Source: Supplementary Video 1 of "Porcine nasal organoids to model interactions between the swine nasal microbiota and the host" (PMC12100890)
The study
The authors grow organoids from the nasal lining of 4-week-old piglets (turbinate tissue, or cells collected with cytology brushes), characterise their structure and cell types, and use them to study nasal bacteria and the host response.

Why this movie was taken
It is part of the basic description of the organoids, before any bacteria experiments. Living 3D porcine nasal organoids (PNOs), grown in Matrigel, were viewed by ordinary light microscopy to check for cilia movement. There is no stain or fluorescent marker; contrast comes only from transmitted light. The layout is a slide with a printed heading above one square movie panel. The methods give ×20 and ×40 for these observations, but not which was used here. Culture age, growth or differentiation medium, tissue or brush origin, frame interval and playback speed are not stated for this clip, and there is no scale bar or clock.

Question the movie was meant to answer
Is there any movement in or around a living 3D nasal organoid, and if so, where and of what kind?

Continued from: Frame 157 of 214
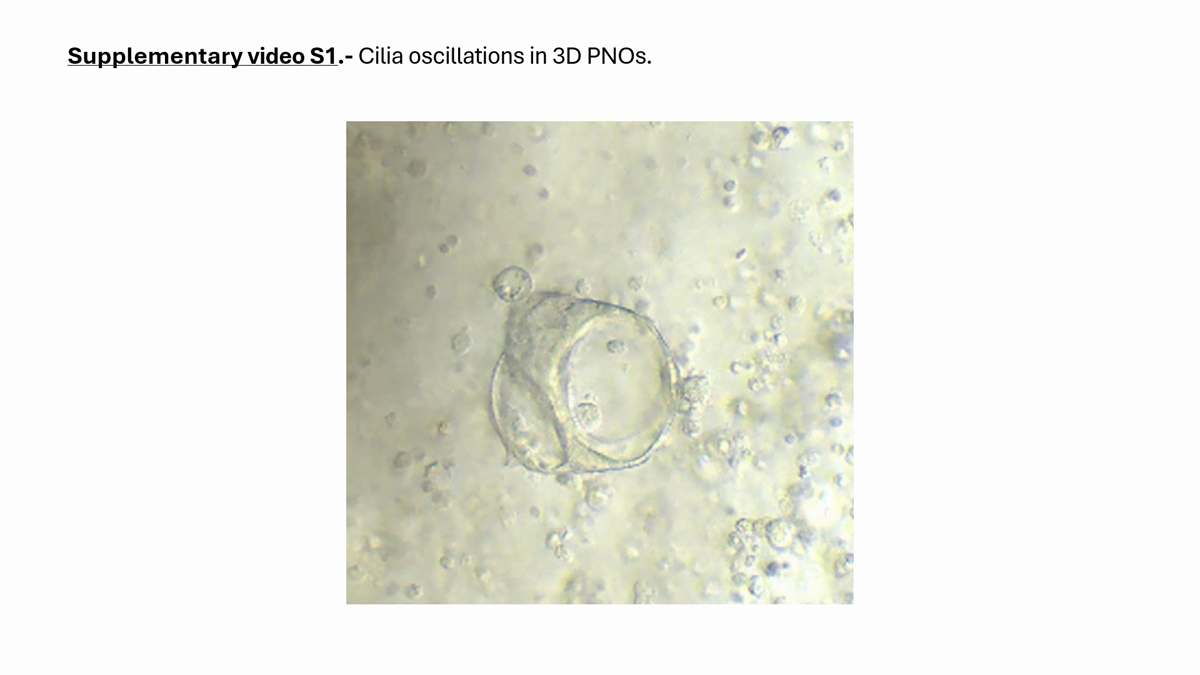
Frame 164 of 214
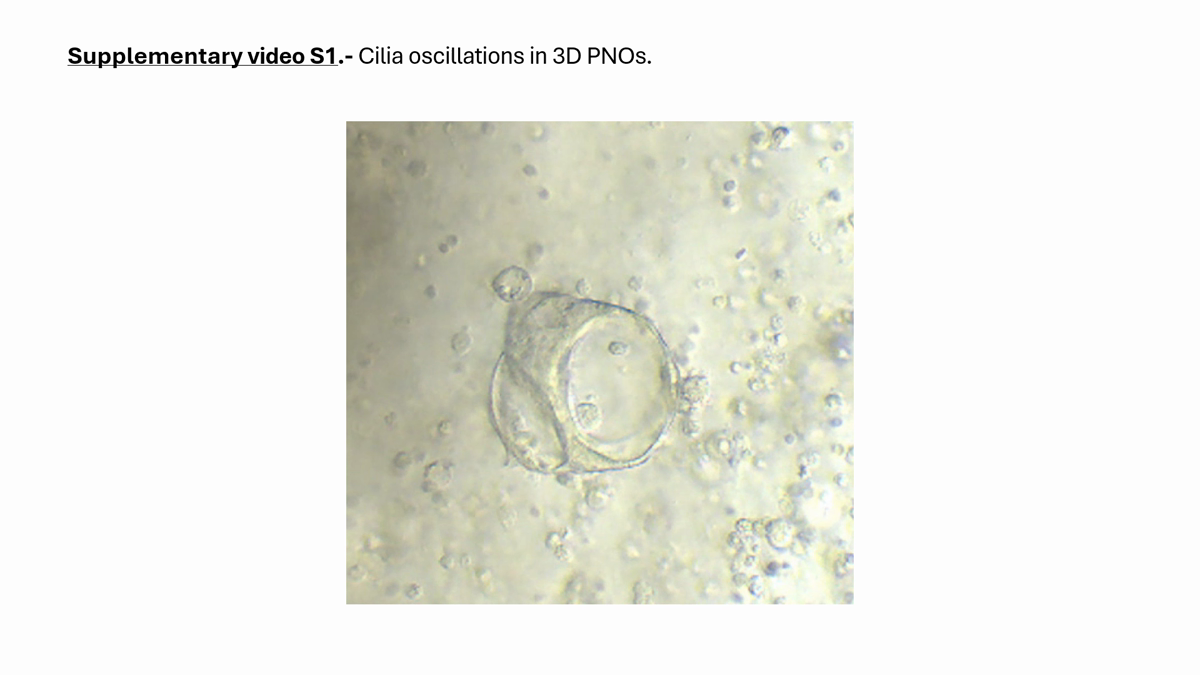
The septal lining keeps flickering and the luminal flow continues its circulation, with no new behaviour over these seven frames. The clump creeps a little farther toward the outer wall and the large, probably shed cell's end of the lumen, and its oval outline tilts slightly. It also gains a paler centre and a crisper rim, as expected if it is still rolling or changing depth.

The third body edges the other way, toward the septum, and turns from a faint dark mark into a small pale spot. It already moves nearly twice as fast as on the outer side, as expected of a particle returning toward the lining that drives the flow. The clump has by now come back to about the same side of the eddy's centre where the pair began.

The large cell stays beside the septum with its speck, and the outer wall and outside bodies hold still. Ciliary beating on the septum explains both the flicker and the circulation; convection would not explain the flicker.

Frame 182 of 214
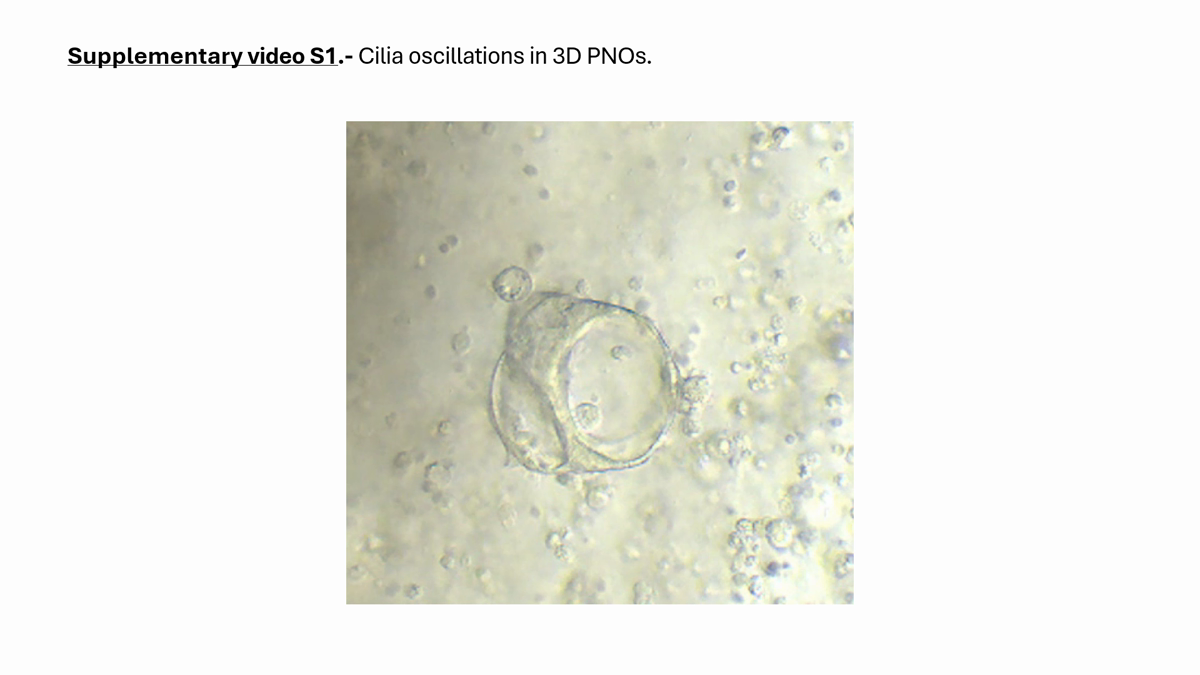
The circulation carries the clump down the outer side, toward the large, probably shed cell's end, and draws the third body quickly back to the septum. The third body can be followed as a pale spot that shrinks, then appears beside and finally as a tiny dark speck, probably from a change in depth or orientation. It speeds up to about four times its pace on the outer side. It has now gone almost all the way round the loop, always in the same sense, so the lumen holds a lasting eddy whose fastest limb lies nearest the flickering septal lining. That is what cilia on the septum would drive in a closed cyst.

The clump is still rolling: its single oval gives way to a rounder, darker-rimmed part on the septal side and a fainter part on the outer-wall side. Two parts showing again strengthens the view that the partners overlapped earlier rather than merged.

The speck beside the large cell becomes a more distinct round body, still nearby. The large cell and outer wall hold still.

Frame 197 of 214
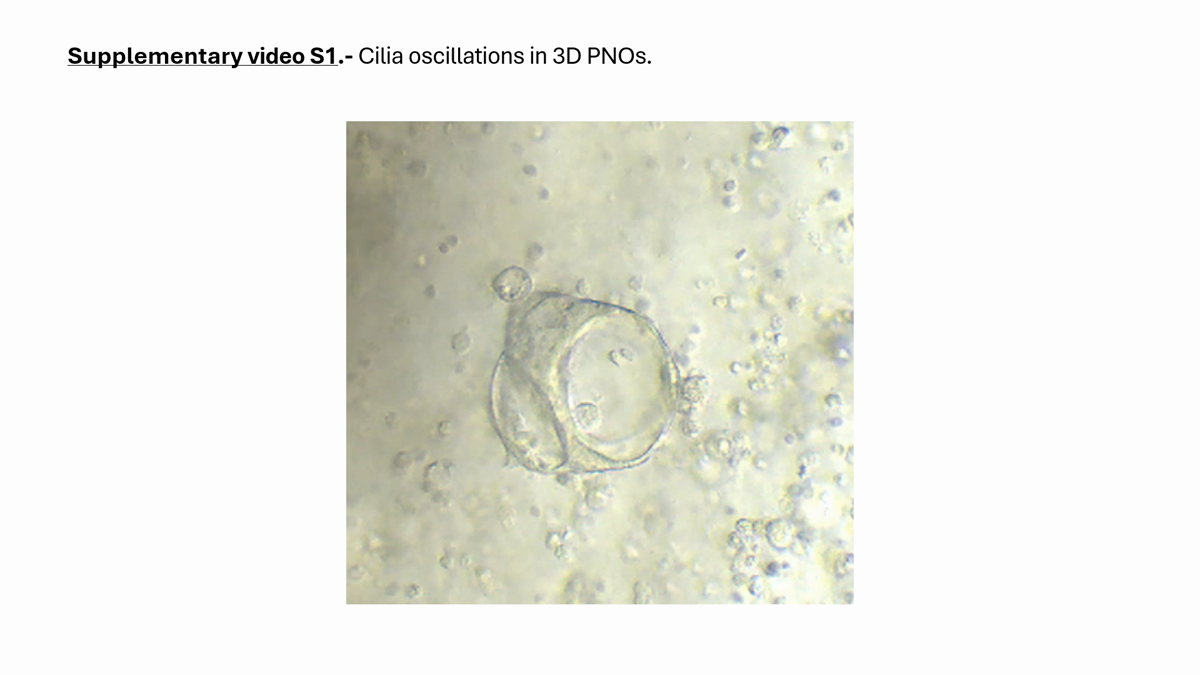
The luminal flow has rolled the clump far enough that its two partners show again as separate bodies with a gap between them. This is clear by about halfway through the interval, and afterwards they change little. The septal-side partner shifts slightly toward the large, probably shed cell's end and becomes a dark, open crescent, while the paler outer-wall partner stays nearly in place, so the line joining them tilts. The reopened gap is strong evidence that the partners had overlapped in projection rather than fused, though a flexible mucus link could also have let them part.

Early in the interval the third body continues to the septum, still fast, and is lost as it starts along the flickering lining, where it was also faint on its first pass.

The speck beside the large cell moves slightly toward the outer wall and changes from a round body to a small V-shaped outline, so it too is probably turning or changing depth. The large cell, outer wall and bodies in the gel hold still, while the septal linings of both compartments keep flickering as beating cilia would.

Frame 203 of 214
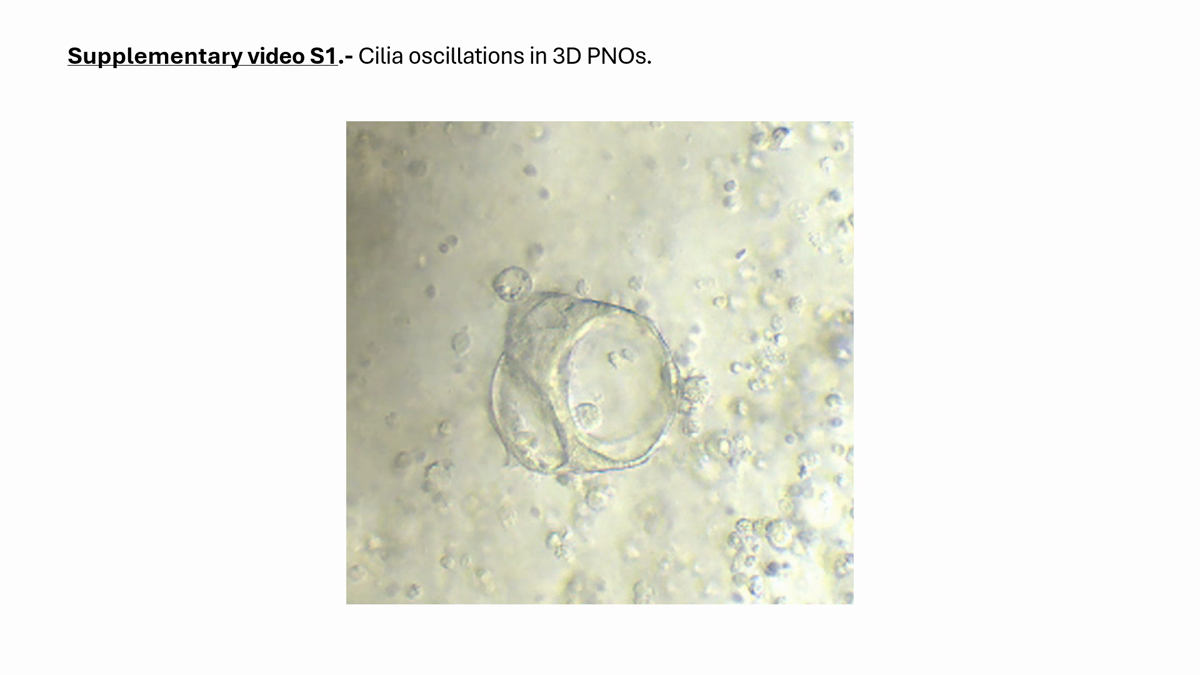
The luminal flow only nudges the clump here. The septal-side partner settles very slightly farther toward the septum and the large, probably shed cell's end of the lumen and its open crescent fills in to a more compact outline, while the outer-wall partner stays in place and loses some of its pale centre. The gap between them stays open and may widen a little. These are changes of a few frames at the limit of what can be measured, consistent with slow continued rolling or a small change in depth.

The quiet spell does not come from slower cilia: the septal linings of both compartments flicker as strongly as before. The clump is simply on the slow side of the eddy, away from the septum, where the third body also moved least.

The V-shaped speck, the large cell, the outer wall and the bodies in the gel hold still.

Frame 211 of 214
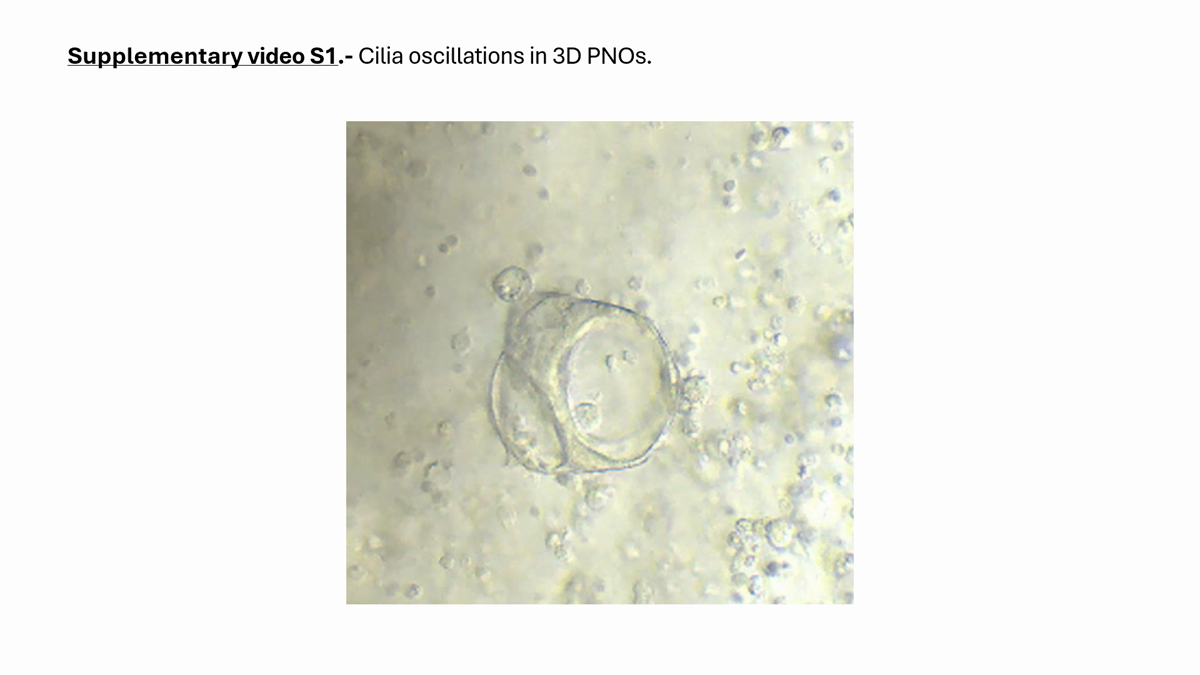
The luminal flow is moving the clump again after the quiet spell, still in the same sense. Both partners shift slightly toward the large, probably shed cell's end of the lumen, and the septal-side partner also slides toward the septum, so the gap widens with little change in the angle between them. The pair may be rolling flatter into the image plane, a stretchable mucus strand may be letting them separate, or they may no longer be linked at all. The inner partner being drawn toward the septum fits the pull of the faster fluid there, as happened when the partners last approached it. The septal-side partner turns from an open crescent into a compact upright oval, which fits continued rolling.

The V-shaped speck stays close to the large cell and changes only slightly. As the clip nears its end, two kinds of movement persist: slow transport of loose material in the large lumen, and the rapid flicker of the lining on the septal faces of both compartments. The large cell, outer wall and bodies in the gel hold still. Beating cilia on the septum account for both, though single cilia are not resolved.

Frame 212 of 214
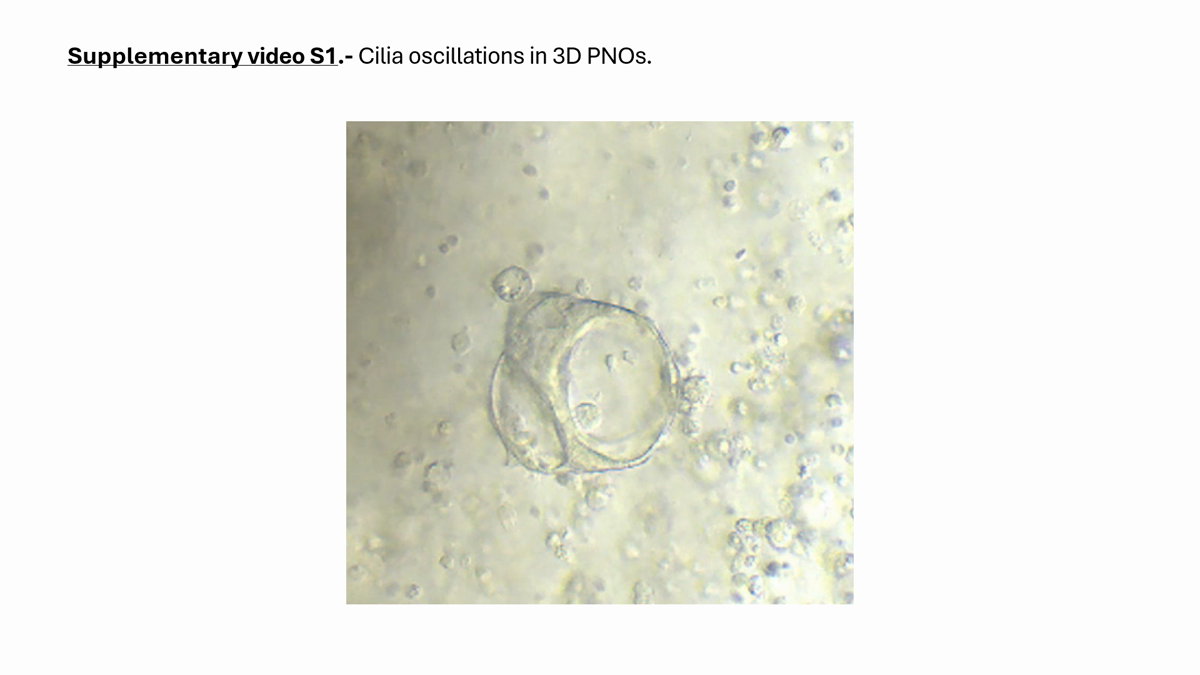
Over this single frame the septal lining changes while everything else stands still, which separates the fast process from the slow one. The fringe on the septal faces of the narrow compartment and the large lumen is reshuffled, roughly twice as much as the outer wall, roof tissue or neighbouring cyst, whose small changes come with the whole picture sharpening. Both partners of the clump keep their positions, gap and angle, and the large, probably shed cell and its V-shaped speck stay beside the septum.

Cilia would produce just this pairing. A stroke is short enough to alter the fringe within one frame step, whereas the net flow it drives is too slow to move a cell-sized body visibly in that time. Because the fringe looks different at nearly every new frame, the video is too slow to follow a stroke or give a beat frequency. The "cilia oscillations" of the heading are therefore visible as flicker of the apical border, not as individual cilia.

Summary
This porcine nasal organoid is an epithelial cyst with a large lumen and a narrower compartment beside it. Two linked processes run through the clip. First, the apical lining on the septal faces of both compartments flickers from frame to frame (frames 3–212), more than twice as strongly as the outer wall, roof tissue, neighbouring cyst or gel. Second, loose bodies in the large lumen circulate. A faint third body goes toward the septum (frames 23–31), along it and over the far end (31–81), down the outer side (81–140) and back to the septum (157–188), almost exactly one full turn. The paired bodies follow the same sense: outward by 31, round to the septum by 109, over the far end as one compact outline by 126–140, and back to about where they began by 164. They show as two bodies again by 197. The large, probably shed cell, the outer wall and the bodies in the gel hold still.

Both circuits keep one direction, and movement is fastest beside the flickering septum; the third body travels about four times faster there than on the outer side. Healthy human airway organoids likewise show a directional mucus spin, absent in lines with immotile cilia (PMC8647008).

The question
The movie answers the question: yes, there is movement, of two kinds. The septal lining of both compartments flickers rapidly, which is the visible trace of "cilia oscillations", and the fluid of the large lumen circulates slowly. Stage drift is excluded because the walls and gel are still. Random wandering and simple settling do not fit two circuits in one direction, and convection does not explain the flicker. Ciliary beating is therefore the best explanation for both, although no single cilium is resolved and there is no control with stopped cilia. About a third of the frames repeat the one before, and the flicker changes at nearly every new frame, so beat frequency and real speeds cannot be read.

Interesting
First, the flicker is confined to the septal side, where the epithelium is thick, and is not detected along the thin outer wall (frames 3–212). Ciliated cells may be sparse or absent where the wall is stretched; moderately sure, since cilia facing the viewer or out of focus could be missed. Staining for acetylated tubulin and FOXJ1 with high-speed imaging of the border would test it.

Second, a patch of cilia on one side appears enough to turn over the fluid in much of the far half of a closed lumen (frames 23–188). Bead tracking before and after a dynein inhibitor such as ciliobrevin D would show whether flicker and circulation stop together.

Third, the pair closes into one outline and reopens (frames 114–197), and its gap also widens as it nears the septum (96–102). Overlap in projection is likelier than fusion, and any mucus link must be flexible. Fast volumetric imaging with mucin labelling could decide. The large cell stays still throughout, so it may be attached or in slow fluid; membrane and viability dyes would tell.

